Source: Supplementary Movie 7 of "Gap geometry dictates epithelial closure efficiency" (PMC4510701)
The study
The authors grow confluent MDCK (dog kidney epithelial) cells around silicone stencils on fibronectin-coated glass, lift the stencil to leave an undamaged gap of chosen shape, and film the closure. They ask how cell crawling and a contractile actomyosin cable along the gap edge each contribute. They call edge where tissue protrudes into the gap "positive" curvature, and edge that curves the other way "negative".

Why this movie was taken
To test the mechanical connection between neighbouring regions of opposite curvature. A 355 nm ultraviolet laser cuts the edge cable at the two sides of a positive region; white circles mark the cut sites. Cells stably express GFP-actin (greyscale, single confocal view); its level varies between cells, so brightness cannot be compared between them. Part one, labelled "Ablation", has one image every 1.1 s according to the caption and methods (the printed label reads "1.1frames/s"). Part two, labelled "Gap closure", has one image every 5 min for 1 h. No scale is given for the movie.

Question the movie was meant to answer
What do the protruding region and the neighbouring gap edge do after the cable is cut, within seconds and over the next hour?

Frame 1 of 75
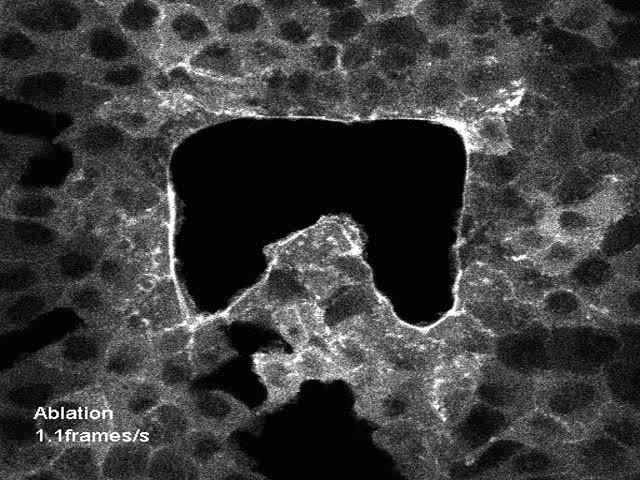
An MDCK sheet surrounds a gap left by a stencil, and its edge cells can close that gap in two ways. They can crawl over the fibronectin on actin-driven lamellipodia, or they can shorten an actomyosin cable that is coupled from cell to cell through adherens junctions. A cable under tension pulls toward the inside of its curve. It should therefore draw a concave (negative) edge into the gap but pull a protruding (positive) edge back toward the tissue, so crawling at a protrusion would have to work against it.

Both structures are visible here. GFP-actin forms a thin, nearly continuous band along the gap walls, the two bays and the flanks of the tissue peninsula, and its smooth arcs in the bays suggest tension. At the peninsula's tip the cells have a ragged, ruffled margin extending beyond bundled actin, probably lamellipodia. Fainter fringes also project past the cable along the side walls, so the two modes are not strictly separated. Dark patches behind the peninsula may be weakly expressing cells or cell-free areas; actin alone cannot tell.

No cut is marked yet and the band looks intact on both flanks, so this is the baseline. Severing it there will test whether tension links the bays to the peninsula: recoil within seconds would reveal stored tension, and the next hour would show whether the cable restrains the tip or drives the bays.

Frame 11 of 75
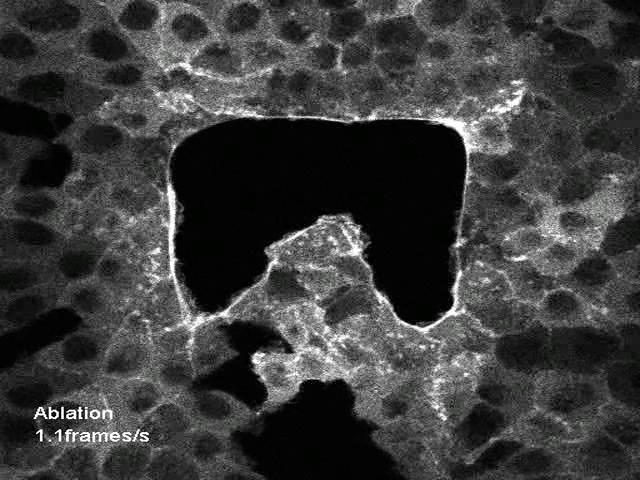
The gap edge is in near mechanical balance over these ten seconds or so: the peninsula's tip, both flanks and the two bays hold their positions, and the actin band stays continuous with no cut marked. Stillness does not mean the cable is slack. A contractile cable can carry high tension without moving if cell-substrate adhesions, neighbouring cells and crawling at the tip resist it, and this film cannot separate those contributions before the cut.

The thin fringes beyond the cable and the ruffled tip margin change only subtly, with no net advance. That is expected, because lamellipodial crawling in epithelial sheets generally takes minutes to move an edge appreciably, so this interval says little about whether the tip cells are crawling. Its value is as a control: with the edge this steady, a sudden displacement right after the cut could be attributed to released tension rather than to ongoing migration.

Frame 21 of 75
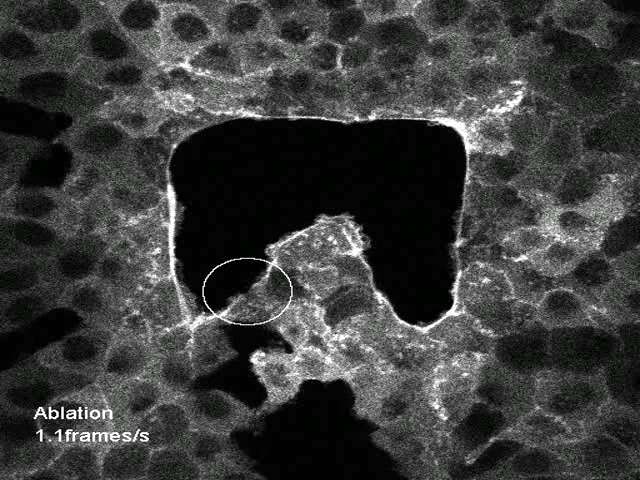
The laser opens the edge cable on one flank of the peninsula, and the margin answers within a single image, about a second. The GFP-actin band still crosses the marked site as a taut line for roughly three seconds after the circle appears. It then loses its continuous bright core, a notch opens in the cell edge, and the smooth margin turns ragged and sags slightly toward the tissue. Bleaching alone could dim the GFP, but it would not reshape the edge, so the cable has probably been severed. The retreat fits cut ends being pulled apart by tension, with the damaged cortex no longer holding the margin straight, although direct laser damage to the cell could contribute.

The peninsula's tip and the bay beside it have not clearly shifted. The tip is still held by the uncut opposite flank, and probably by its substrate adhesions and neighbours; viscous drag would also slow any wider recoil. One local cut therefore does not yet show how strongly the cable couples the protrusion to the bays.

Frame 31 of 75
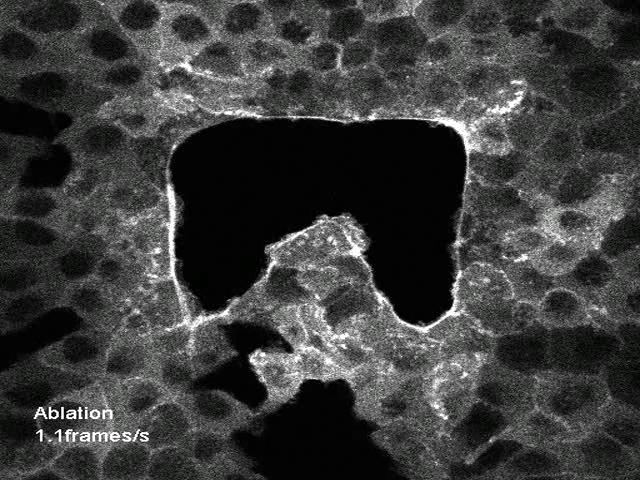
The cut flank yields in two phases. At the cut itself the margin sags by about 1% of the gap's width over the first five or six seconds, then stops, and the notch fills in. Toward the bay, the margin beside the cut only now begins to slip back, slowly rather than with a snap. The early part fits release of stored tension taken up by adhesions to fibronectin, junctions with neighbours and the remaining cortex. The slow part looks more like viscous relaxation, or withdrawal of the thin fringe that had lain outside the cable, and the film cannot separate these.

The peninsula's tip, the opposite flank and both bays stay put, and cells away from the cut show no change, so the response is confined to the wounded stretch of edge. The cut margin is less ragged and gently concave, but its actin stays at roughly two-thirds of its former brightness while other cables keep theirs, so the bundle is not rebuilt. With the opposite flank still intact, the tip's steadiness does not yet test full release.

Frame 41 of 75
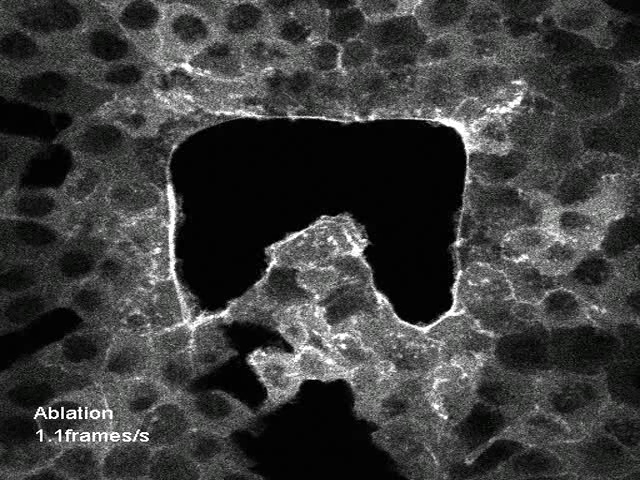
The first-cut flank keeps yielding slowly. Beside the cut, on the side toward the bay, the margin creeps back by roughly another 0.5% of the gap's width over these ten seconds or so, and its actin fades further, while the cut point itself holds the same gentle concave line. The fast, elastic part of the response is over; what continues is a slower relaxation, probably viscous yielding of the unsupported cortex or retraction of the fringe outside it. No bright cable returns. Rebuilding a contractile bundle generally takes minutes, so the lack of recovery here is not surprising.

The slow retreat does not spread. The peninsula's tip, the opposite flank and both bay floors show no clear net displacement, and on the opposite flank the cable remains bright and continuous into its bay. Adhesions and junctions therefore seem to confine the lost support to the wounded cell and its edge. The tip's ruffles flicker without advancing. No new cut is marked, so this is the baseline for cutting the second flank, with one side still drifting.

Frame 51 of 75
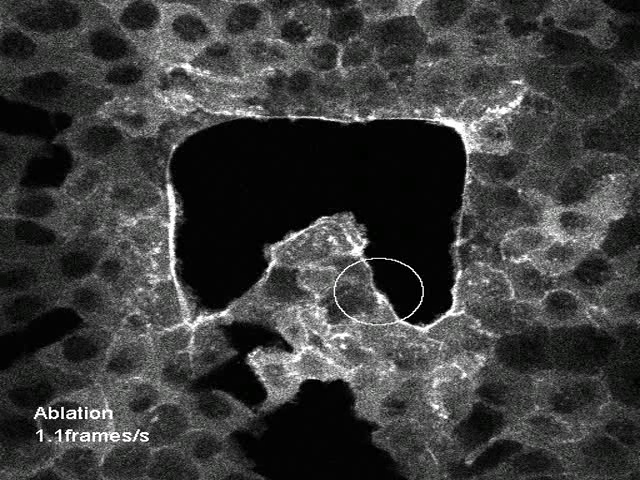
The second flank of the peninsula is now marked for cutting, but its cable has not recoiled. Within the circle, GFP-actin still runs from the tip past a bright spot, probably a cell-cell junction where cable segments anchor, and down into the bay. At the first cut, too, the band was still intact when its circle appeared, so this is probably the last moment before severing.

For roughly ten seconds beforehand, the tip and the bay beside this flank held still. The first-cut flank is close to a new balance but not quite there: its margin still slips back slightly on the side toward the bay, its actin remains weak, and residual cortex, adhesions and neighbours increasingly carry the load. On the far wall of that first-cut bay, near its corner, the thin fringe beyond the cable begins to spread, so crawling continues where the cable is intact. The ruffles at the tip fluctuate without advancing. Both of these movements are slow and on the other side of the peninsula, so an abrupt retreat of this flank could be attributed to the second cut.

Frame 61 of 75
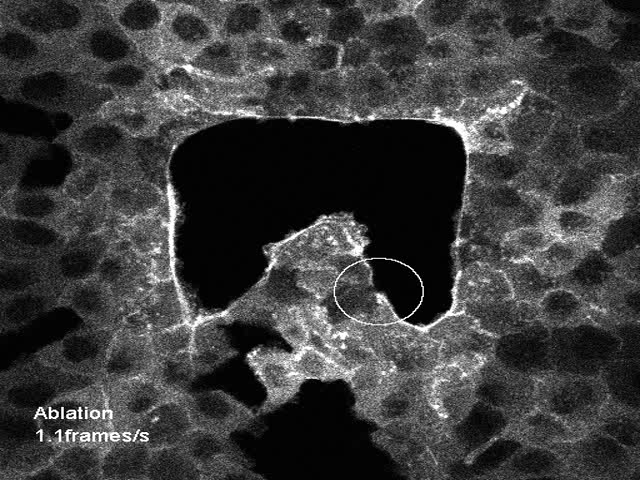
The second flank of the peninsula now gives way, with a smaller recoil than the first. Within a few seconds of the circle appearing, the actin line between the tip and the bright junction-like spot loses its straight course. The margin there retreats slightly into the tissue, leaving the spot as a small corner, and then holds for the remaining seconds. A fast step followed by a plateau fits the cable being severed on the tip side of that spot, with the spot still anchoring the segment that runs into the bay. Laser damage to the cell cortex could contribute, and bleaching would explain dimming but not the notch.

With both flanks apparently cut, the tip neither springs forward nor collapses, and both bays keep their shape. Adhesions to fibronectin and neighbouring cells probably hold them on this timescale. Any effect on the protrusion may therefore need minutes, through crawling and cable remodelling, which the next hour can test.

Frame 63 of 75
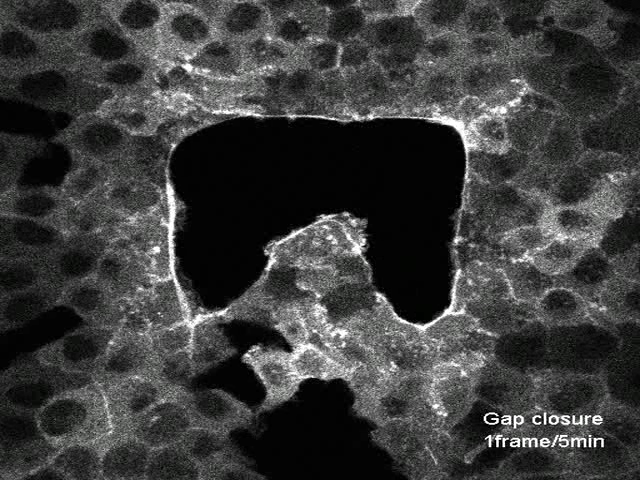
The tissue starts the closure phase with its gap almost unchanged in shape. The elastic response to the cuts is spent, and any slower response has barely begun. This is the first image of the 5-minute series, and the delay since the second cut is not given, so no rate can be read across the switch.

The second-cut flank has not visibly healed into a bright cable. Its actin stays weak between the peninsula's tip and the junction-like spot, while the segment running from that spot into the bay remains bright. The adjoining bay wall looks slightly more rounded, which would fit tension persisting in that segment while the cut side yields, but the shift is small and a change of focus could contribute.

The tip keeps its height, ruffled margin and internal actin bundle, so weakening both flanks has not launched it forward. From here, tip advance would point to crawling freed from cable restraint, whereas retreat of the bays would show they had lost forward pull.

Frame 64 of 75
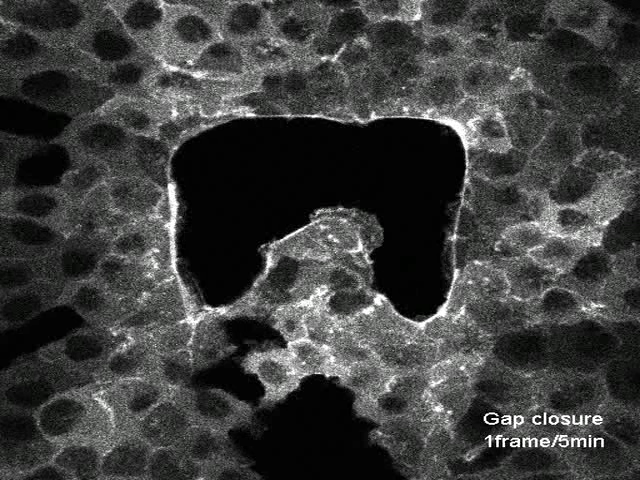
The peninsula's tip now crawls forward: within five minutes its cell spreads a broad, thin, ruffle-edged lamellipodium over the gap floor, about 2% of the gap's width forward and three times as far sideways, toward the second cut. The actin bundle that arched smoothly inside this part of the tip has become a short, kinked bright remnant behind the new margin. That fits a bundle losing tension once its flank anchorage was cut, letting Arp2/3-type branched actin push outward unopposed. The tip's other shoulder keeps a straight, bright cable and barely advances, so any restraint seems to have been lost only locally. Yet thin lamellipodia also spread past the intact cables on the bays' far walls in the same interval, so part of this surge may be general crawling, and release at the tip is probable rather than proven.

The bay beside the second cut does not retreat; its floor rounds and moves forward about two-thirds as far as the tip. The junction-like spot at its rim stays bright, with actin running back from it along what is probably a cell-cell contact. This bay segment therefore seems to have kept an anchor, and probably its tension, despite the cut.

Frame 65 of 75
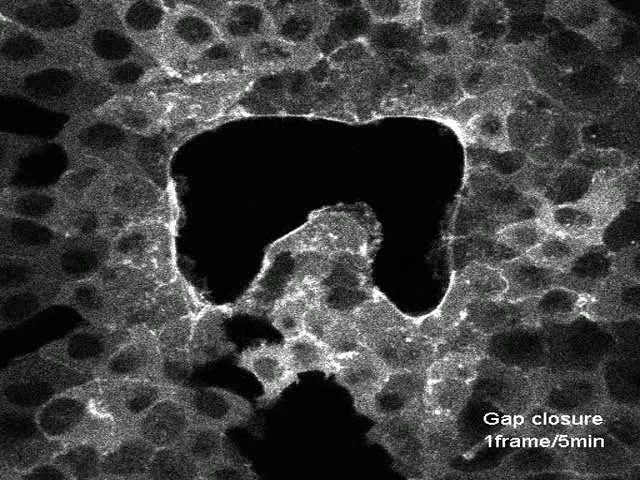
The gap now closes on both kinds of edge at once, but more slowly at the peninsula than in the previous interval. Its tip gains only a little forward ground, and the lamellipodium spreads hardly any farther sideways. The kinked actin remnant shrinks to a small spot, consistent with continued disassembly or contraction of a bundle that has lost its anchorage, though focus could contribute. A faint arc behind the ruffles may be new bundling.

The bay beside the second cut now advances more than the tip. Its floor stays smooth, lined by bright actin still tied to the junction-like spot, as expected if the surviving segment pulls it forward. The largest gain is on that bay's far wall, where a broad lamellipodium crosses the intact cable and pushes the margin forward by 3-4% of the gap's width. A smaller one spreads along the other bay's wall. Crawling is therefore strong where nothing was cut, and the tip's protrusion is not unique. On the first-cut flank, the shoulder loses its small protrusion and the margin straightens along a more continuous actin line, suggesting that the cable is partly rebuilding.

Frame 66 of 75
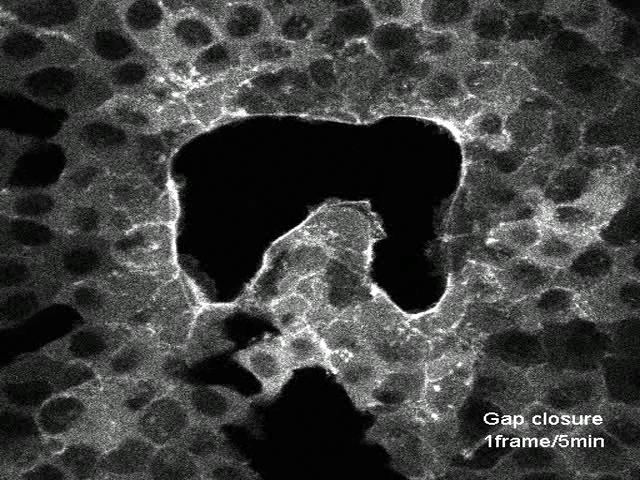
The peninsula begins to re-bundle actin along its flanks while its tip keeps crawling, gaining almost as much forward ground as in the first five minutes. On the first-cut flank, the shoulder's corner smooths out and a bright, nearly unbroken actin line now runs from the bay to the tip, strengthening the case for cable repair. On the second-cut flank, the ruffles just below the tip withdraw and a sharper actin line lies along part of that side, though it remains patchy. Lamellipodia persist mainly at the tip's corner and as a thin fringe along its front, where a fine new actin line has also formed. Early repair on the sides therefore does not yet halt the front. Rho-driven myosin assembly would probably produce such bundling, but myosin is not labelled and focus may sharpen the lines.

The bay beside the second cut gains a little more ground, its actin-lined floor becoming more angular around what may be a cell-cell junction. The other bay's floor flattens. Neither bay retreats, so their edges have kept or recovered effective support despite the cuts.

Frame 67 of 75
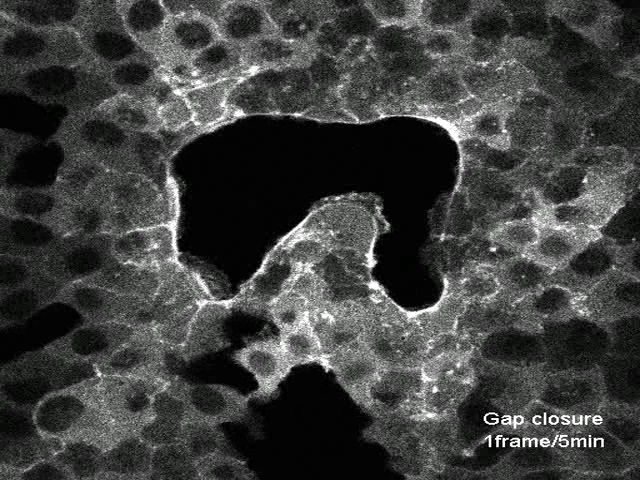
Crawling carries the peninsula's tip forward at much the same pace. A ruffled lamellipodium with bright actin spots spreads along its front, ahead of a smooth actin arc that stays roughly where the earlier fine line and inner arc lay. Protrusion and bundling thus run together, as expected if branched actin assembly extends the front while filaments align behind it.

The flanks meanwhile become more cable-like. The first-cut shoulder straightens into one nearly unbroken line from bay to tip, and the second-cut flank carries a brighter line toward the junction-like spot. This probably reflects cable repair with renewed tension, though that tension is untested.

The bay beside the second cut edges forward slightly, and the corner of the first-cut bay fills by about 3% of the gap's width. There a wall cell spreads a broad, thin lamellipodium past its intact cable, the widest yet, its faint curved bands perhaps ruffles or actin moving rearward. Crawling thus contributes even within a negative region, so bay advance cannot be credited to cable pull alone.

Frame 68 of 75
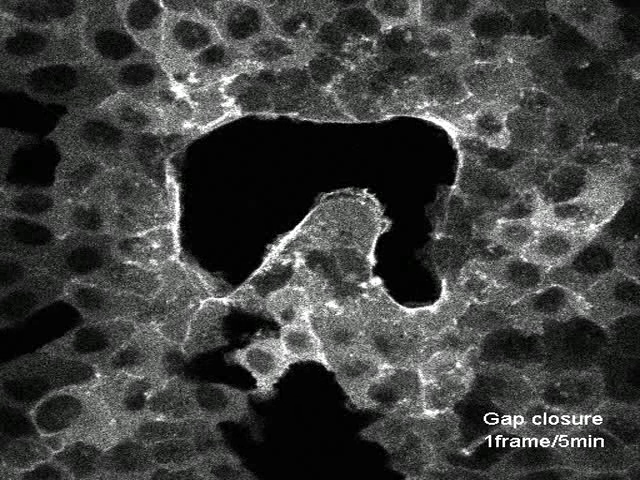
The tip cell moves its body up behind its latest protrusion while the front keeps advancing, by about 2% of the gap's width. Its cytoplasm fills most of the space between the earlier smooth actin arc and the ruffles, and that arc is replaced by actin closer to the front, probably as new adhesions hold the margin. On the second-cut side, the ruffle rounds into a small loop, perhaps a fold.

The first-cut flank keeps a straight, thick actin line, but small ruffles now project past its middle, so an apparently rebuilt cable does not fully suppress protrusion. On the other flank, the junction-like spot brightens and bulges, perhaps from actin gathering at an anchor under load, although focus could contribute.

Both bays keep advancing. The second-cut bay's floor becomes rounder and smoother, as cable pull would produce, while lamellipodia persist on its far wall without much net gain. In the first-cut bay, the wall's banded lamellipodium partly draws back into a narrower, more uniform sheet beyond a weaker actin line, as the cell body follows; this favours crawling there.

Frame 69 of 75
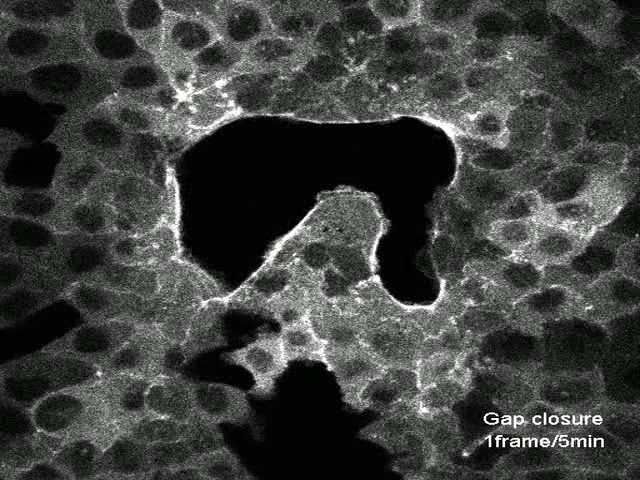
The peninsula spends these five minutes consolidating its edge, gaining almost no ground. Along the second-cut flank, a more even, gently concave actin line runs from the tip cell to the junction-like spot, and the former loop is reduced to a short fringe outside it. This strengthens the case for cable repair, although tension remains untested. The spot itself shrinks and bulges less. Sharper nuclei throughout the peninsula point to a focus change, so its earlier brightening is weak evidence of load.

At the tip, a fine actin line lies just behind a small central ruffle, so bundling and protrusion continue side by side.

In the first-cut bay, the wall cell's body fills much of the space its lamellipodium had covered, with only diffuse actin at its margin: crawling followed by catch-up, without an obvious strong cable. A thin, rounded lamellipodium also spreads from the second-cut bay's far wall, while its bright, concave floor moves forward only slightly, if at all. Crawling is therefore the clearer contributor at both walls now.

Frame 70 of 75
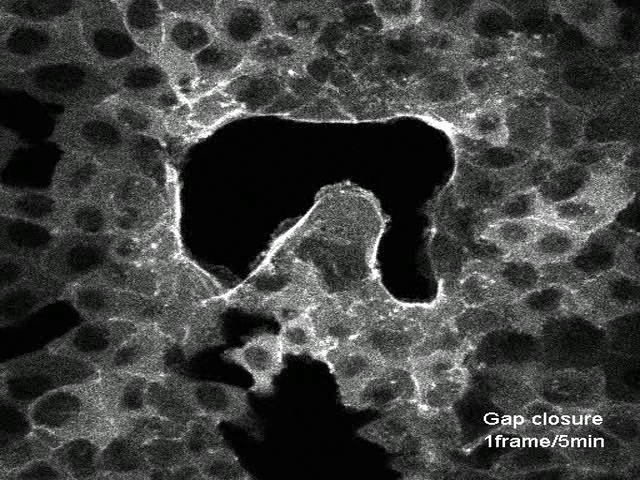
The cells beside the first cut now crawl out past an intact-looking cable. Along that flank, the actin line stays straight, bright and nearly stationary, while thin lamellipodia with curved, ruffle-like bands extend beyond its middle and lower parts. A similar sheet spreads from the opposite wall into the bay's vertex, which fills by about 3% of the gap's width, the largest gain along the gap edge measured in these five minutes. Branched actin probably grows beneath or beside the contractile bundle, so a rebuilt cable and crawling can coexist in one cell. The nuclei in the peninsula also blur, so a focal shift toward the substrate may exaggerate how suddenly these thin sheets appear.

The tip cell takes another clear step, advancing its ruffled front by nearly 2% of the gap's width and again leaving an actin arc behind it. On the second-cut flank, the actin line is thicker and joins the junction-like spot almost without a break, so cable repair now looks likely on both sides, though tension is untested; it has not yet stopped the tip. That bay's concave floor gains only a little ground, and its shape remains compatible with cable pull.

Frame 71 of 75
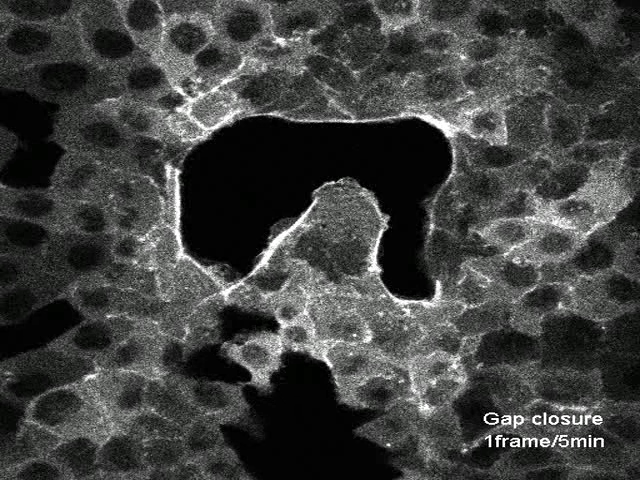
The tip cell again catches up with its own protrusion: its ruffled front moves slightly forward, and its cytoplasm now fills the space up to the ruffles, where the earlier actin arc is no longer distinct. This repeats the earlier cycle of protrusion, bundling behind the front, then filling in, so the peninsula advances in small steps. New adhesions probably secure each step while the arc disassembles or merges with the margin.

The flanks hold their line. On the first-cut side, actin thickens midway along the flank; a rounded lamellipodium persists there, but the fringe lower down shrinks to short spikes. Protrusion beyond this cable is therefore local and reversible, and yields little net advance. On the second-cut side, the concave line still meets the bright junction-like spot, which fits a lasting repair.

That bay's floor edges forward as a smooth, actin-lined curve, compatible with cable pull, while the fringe on its far wall partly withdraws.

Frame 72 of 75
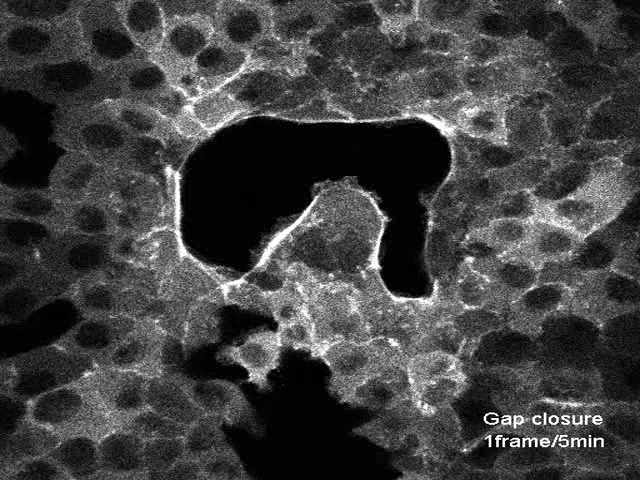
The tip cell extends its cable farther around the protrusion while still crawling at the front. On the second-cut side, actin that was patchy near the tip now forms a bright, nearly unbroken line from the junction-like spot up around the shoulder. This strengthens the case for repair and suggests that bundling is spreading toward the front, probably through myosin-driven alignment, though myosin is not labelled. Ragged ruffles again project ahead of a fine actin arc, repeating the earlier cycle with little net advance.

On the first-cut flank, the rounded lamellipodium gives way to a low, ragged fringe along much of the edge, while the thick actin line beneath stays nearly still. Protrusion there keeps reorganising without carrying the edge forward.

The second-cut bay's concave floor moves slightly forward, and its bright far corner shifts inward, compatible with cable pull narrowing the bay. Ruffles reappear higher on that bay's far wall, so its earlier withdrawal was temporary.

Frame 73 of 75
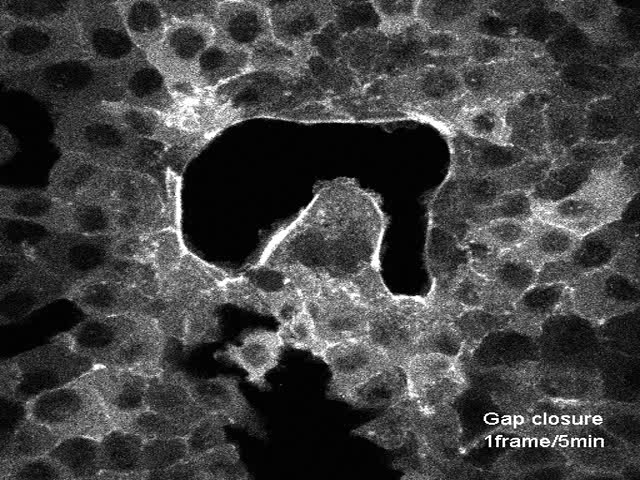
The bay beside the first cut fills in at its vertex while the peninsula's tip stays almost still, and the advance coincides with a weaker actin link rather than a stronger one. The bright line that ran unbroken from the bay's vertex onto the flank is now interrupted over a small cell whose nucleus lies close to the edge, and a faint, thin sheet spreads past it. This cell has probably lost or remodelled its cable segment and is crawling. Cable pull across the corner is less well supported here, so repair on this flank no longer looks fully continuous. Actin patterns also change abruptly in cells far from the gap, so a focal shift could hide an intact bundle.

Farther up this flank, the thick line barely moves beneath its ruffles, and the tip's ruffles reorganise without net gain. The second-cut flank still reaches its bright junction-like spot. That bay's concave floor edges forward only slightly, still compatible with cable pull.

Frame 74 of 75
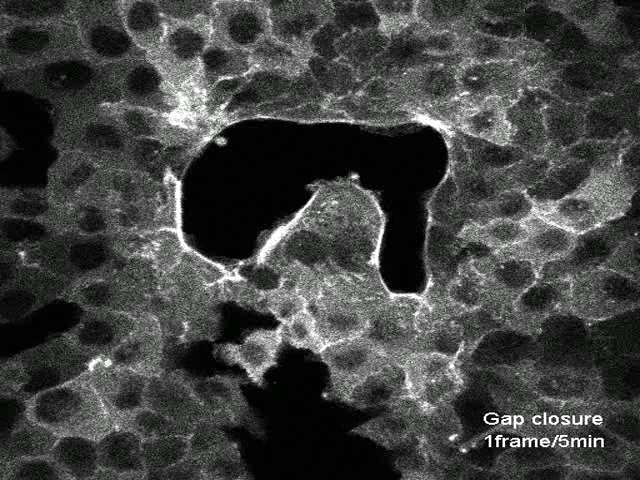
The cells at the vertex of the first-cut bay keep filling that corner, and an actin connection begins to reappear across it. The bay-wall line now meets a bright, branched actin node, probably a junction between cells, and a thinner strand runs from there past the small cell toward the base of the flank. The interruption may therefore have been temporary remodelling or a focal effect rather than lasting cable loss. A thin sheet already lies ahead of the node, so crawling probably leads here while actin bundles behind it; pull through the new strand could contribute but is untested.

The thick actin on the first-cut flank stays nearly still as its fringe shrinks to a low rounded lamellipodium. The tip reshapes its ruffles, with a small bright fold or bleb, but barely advances. Along the second-cut flank the fringe also recedes beside a continuous line, and that bay's smooth floor edges forward slightly, still compatible with cable pull. By contrast, the wall facing the tip, almost still until recently, now widens a thin lamellipodium past its cable on the second-cut side, so crawling has switched on where the edge is nearly straight.

